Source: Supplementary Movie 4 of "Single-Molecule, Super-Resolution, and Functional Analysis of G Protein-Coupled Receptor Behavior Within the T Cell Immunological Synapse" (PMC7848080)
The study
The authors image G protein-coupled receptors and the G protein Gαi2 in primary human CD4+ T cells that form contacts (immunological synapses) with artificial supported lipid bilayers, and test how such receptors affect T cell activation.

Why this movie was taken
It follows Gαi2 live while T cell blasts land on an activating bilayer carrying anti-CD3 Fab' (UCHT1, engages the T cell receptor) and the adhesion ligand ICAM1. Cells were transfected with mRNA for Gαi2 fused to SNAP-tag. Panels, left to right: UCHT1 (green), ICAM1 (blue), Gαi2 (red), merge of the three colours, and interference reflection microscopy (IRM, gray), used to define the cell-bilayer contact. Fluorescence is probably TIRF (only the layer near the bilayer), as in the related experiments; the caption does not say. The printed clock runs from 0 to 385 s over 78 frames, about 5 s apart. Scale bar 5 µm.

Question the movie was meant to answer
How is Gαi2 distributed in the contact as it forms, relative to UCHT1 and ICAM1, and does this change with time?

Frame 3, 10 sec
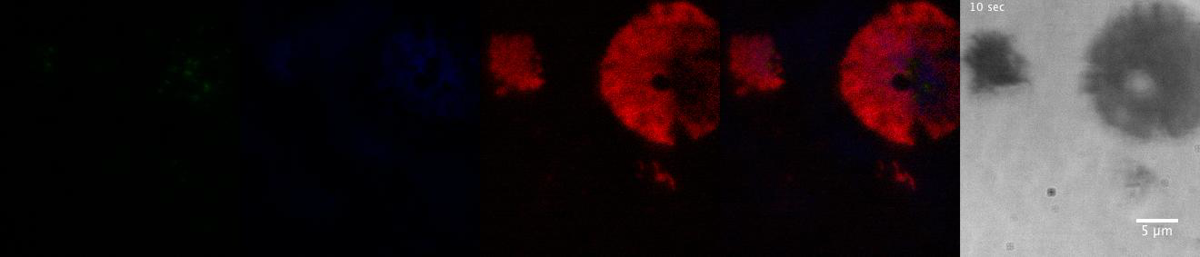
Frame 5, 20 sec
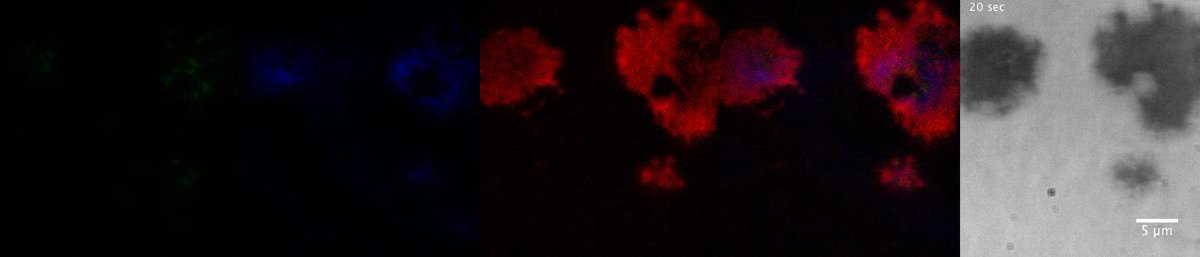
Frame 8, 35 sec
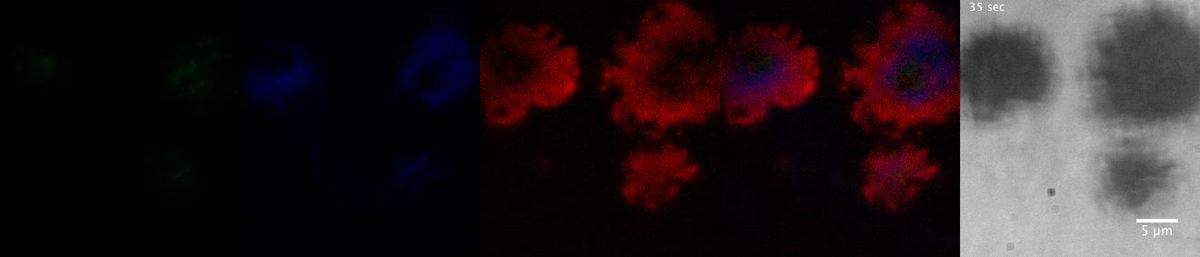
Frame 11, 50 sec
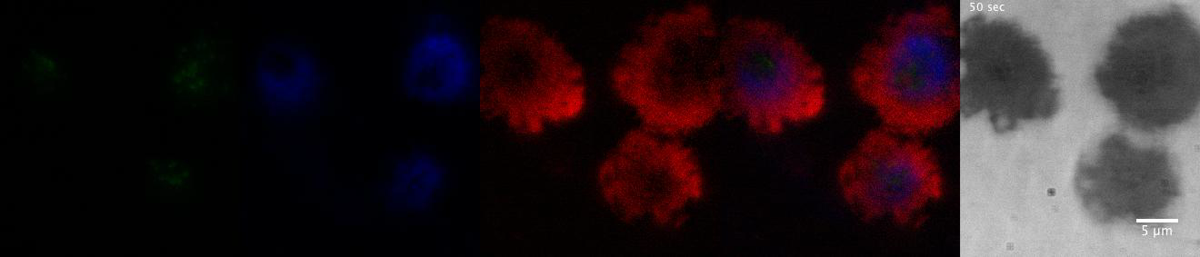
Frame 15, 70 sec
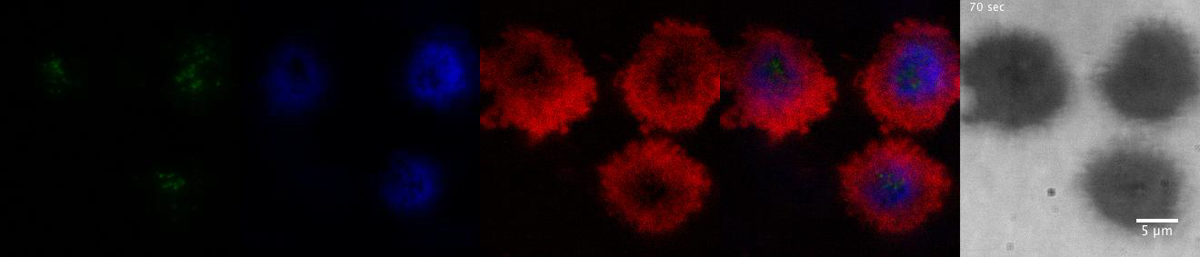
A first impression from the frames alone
A transiently lifted membrane pocket marks the site of the later synapse centre. Seen: at 10-20 s a gap that is pale in IRM and lacks Gαi2 opens inside this cell and stays almost fixed on the bilayer while the flank retracts up to it. The contact re-seals by 30 s, but the same site becomes the hole in the ICAM1 ring, then the UCHT1 cluster and Gαi2-poor core. By eye these stay within about 1 µm of the original pocket to 385 s, despite contraction, re-spreading and repeated protrusion. Inference: the detached dome may have locally excluded LFA-1-ICAM1 bonds or cleared cortical actin, leaving a permissive site where receptor clusters collect. Notes treat the gap as a passing adhesion failure and do not link it to the later fixed centre. The second cell forms a centre without an obvious gap, so a gap is not required, and coincidence is possible in one cell.

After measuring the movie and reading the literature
Brief lift-off among already present receptor clusters
As one T cell landed, a few square micrometres of its underside briefly lifted off and re-sealed a little over one micrometre from where receptors later gathered, but receptor clusters were already around that spot, so the movie does not show that the lift-off chose the site.

What cannot be tested comes first: with no actin label, one large pocket and no set of landings, this movie cannot show why the synapse centre forms where it does.

The lift-off itself is real, in 1 of 3 cells. Between 5 and 25 s a pale patch of about 6 um2 appears in IRM, with a matching hole in the Gai2 film, while the bilayer speck moves less than a quarter of a pixel. ICAM1 at this spot, brighter than its surroundings at 0-5 s, falls to under half of them by 15 s and recovers by about 45 s, some 10-15 s after IRM contact returns; some of those fluorescence frames are blurred.

The link to the later centre is weaker than proposed. The pocket lies 1.2-1.6 um from the final UCHT1 centre, which sits on its rim. Only 2-4% of the footprint is closer, but before the pocket opened the footprint centroid was closer still (0.05 um by Gai2, about 0.4 um by IRM). UCHT1 clusters already surrounded the site at 0 s: of nine peaks, six tracks reach the final cluster and three end early, with merging. So in this cell the pocket opened among existing clusters.

Several measurements weaken my reading. The footprint is cut by the image edge, and its centroid does worse than the pocket in frames 5-6. The UCHT1 centroid beats the pocket by only 0.14 um in frame 3. The Gai2-poor core is nearer the pocket in frame 9, though nearer UCHT1 from frame 15. In the other two cells early UCHT1 and first footprints lay 2-4 um from the final centre, so early prediction holds in 1 of 3 cells. In the lower cell a small pale spot, weak at 55 s and clear by 90-100 s, lay 1.2-1.5 um from the final centre before UCHT1 arrived. In the upper-left cell the pale spot came after. Against the pocket idea, a 3 um2 gap 4.5 um off left no mark.

Three other movies opened have neither landing nor IRM. The paper uses this one for Gai2 redistribution; Figure 5 and Supplementary Figure 3 picture pale mature centres without comment. The nearest precedent, PMC8587899, shows a fixed cell with TCR clusters ringing a patch raised by about 100 nm just before cSMAC formation. New here is only the live opening and re-sealing in one cell.

I judge a pocket opening among pre-existing clusters, without causal role, about 60% likely, coincidence 23%, a contributing pocket 15%.

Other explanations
1. Pocket helps define the centre: about 15%. For: ICAM1 stays low until about 40 s, some 10-15 s past IRM re-sealing, and pocket UCHT1 passes the surround on re-sealing (partly in blurred frames). Lower cell, 1 of 2 others: a pale spot near (180,190), weak from frame 12 (contrast 6-9) and clear by frames 19-21 (13-16), lies 1.2-1.5 um from the final centre while UCHT1 was still 2.5 um (frame 12) to 1.1 um (frame 20) away. Against: clusters pre-date the pocket in the upper-right cell; final centre at its rim; ICAM1 refills by frames 10-12; in the upper-left cell the strong central spot (12.6 at frame 49, 41 at frame 73) appears only when UCHT1 is already within 0.4 um of final.
2. Coincidence, one of several passing adhesion gaps: about 23%. For: frame-1 gap 4.5 um off, and notches, close without trace. Against: only 2-4% of footprint is closer, but this single site was chosen after viewing.
3. Artefact: about 2% for the pocket itself (two channels agree). Compression, blur and scaling limit faint UCHT1/ICAM1 values.

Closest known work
Nearest: PMC8587899 (opened by passages). T cells on ICAM-1/B7-1/pMHC bilayers; one cell fixed just before cSMAC formation has a tightly attached ring of TCR microclusters around the cell centre, enclosing a patch raised by about 100 nm. Same: raised patch ringed by TCR clusters before the centre forms. Left as new here: live opening within 20 s of landing, re-sealing, ICAM1 loss at the site, and its 1.2-1.6 um offset from the final centre, in one cell.
PMC4448150 (opened by passages): in CTLs central cortical actin falls within 1 min and TCRs coalesce into the cleared ring, cSMAC by 2 min. Actin, not membrane height.
PMC3421155 (opened by passages): IRM spreading, contraction and centripetal TCR microclusters; no early gap in passages read.
PMC3275606 (opened by passages): TCR transport with actin flow and myosin IIA; no gap in passages read.
PMC4361759 (opened by passages): T-cell membrane motion by TIRF; no synapse-centre link in passages read.
PMC6748831, PMC7614748 (not opened; abstracts): TCR-bearing ectosomes, possibly relevant to pale mature centres.

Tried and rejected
Drift rejected. "Within 1 um" rejected. The random-site comparison (2-4%) is not convincing: one site, chosen after viewing, and the frame-1 footprint centroid is closer. My own stronger claim, that geometry and first clusters set the centre in general, was dropped because it holds in 1 of 3 cells. My statement that the other cells' pale spots appear only late was corrected: true for the upper-left cell, not for the lower cell. The local-contrast search finds the known pocket (about 20 in frames 3-5); early maxima in the other cells (up to 14.5) appear mainly to be edge gaps in ragged footprints. IRM footprints merged or lost edges in some frames; neither footprint method avoids the image edge.

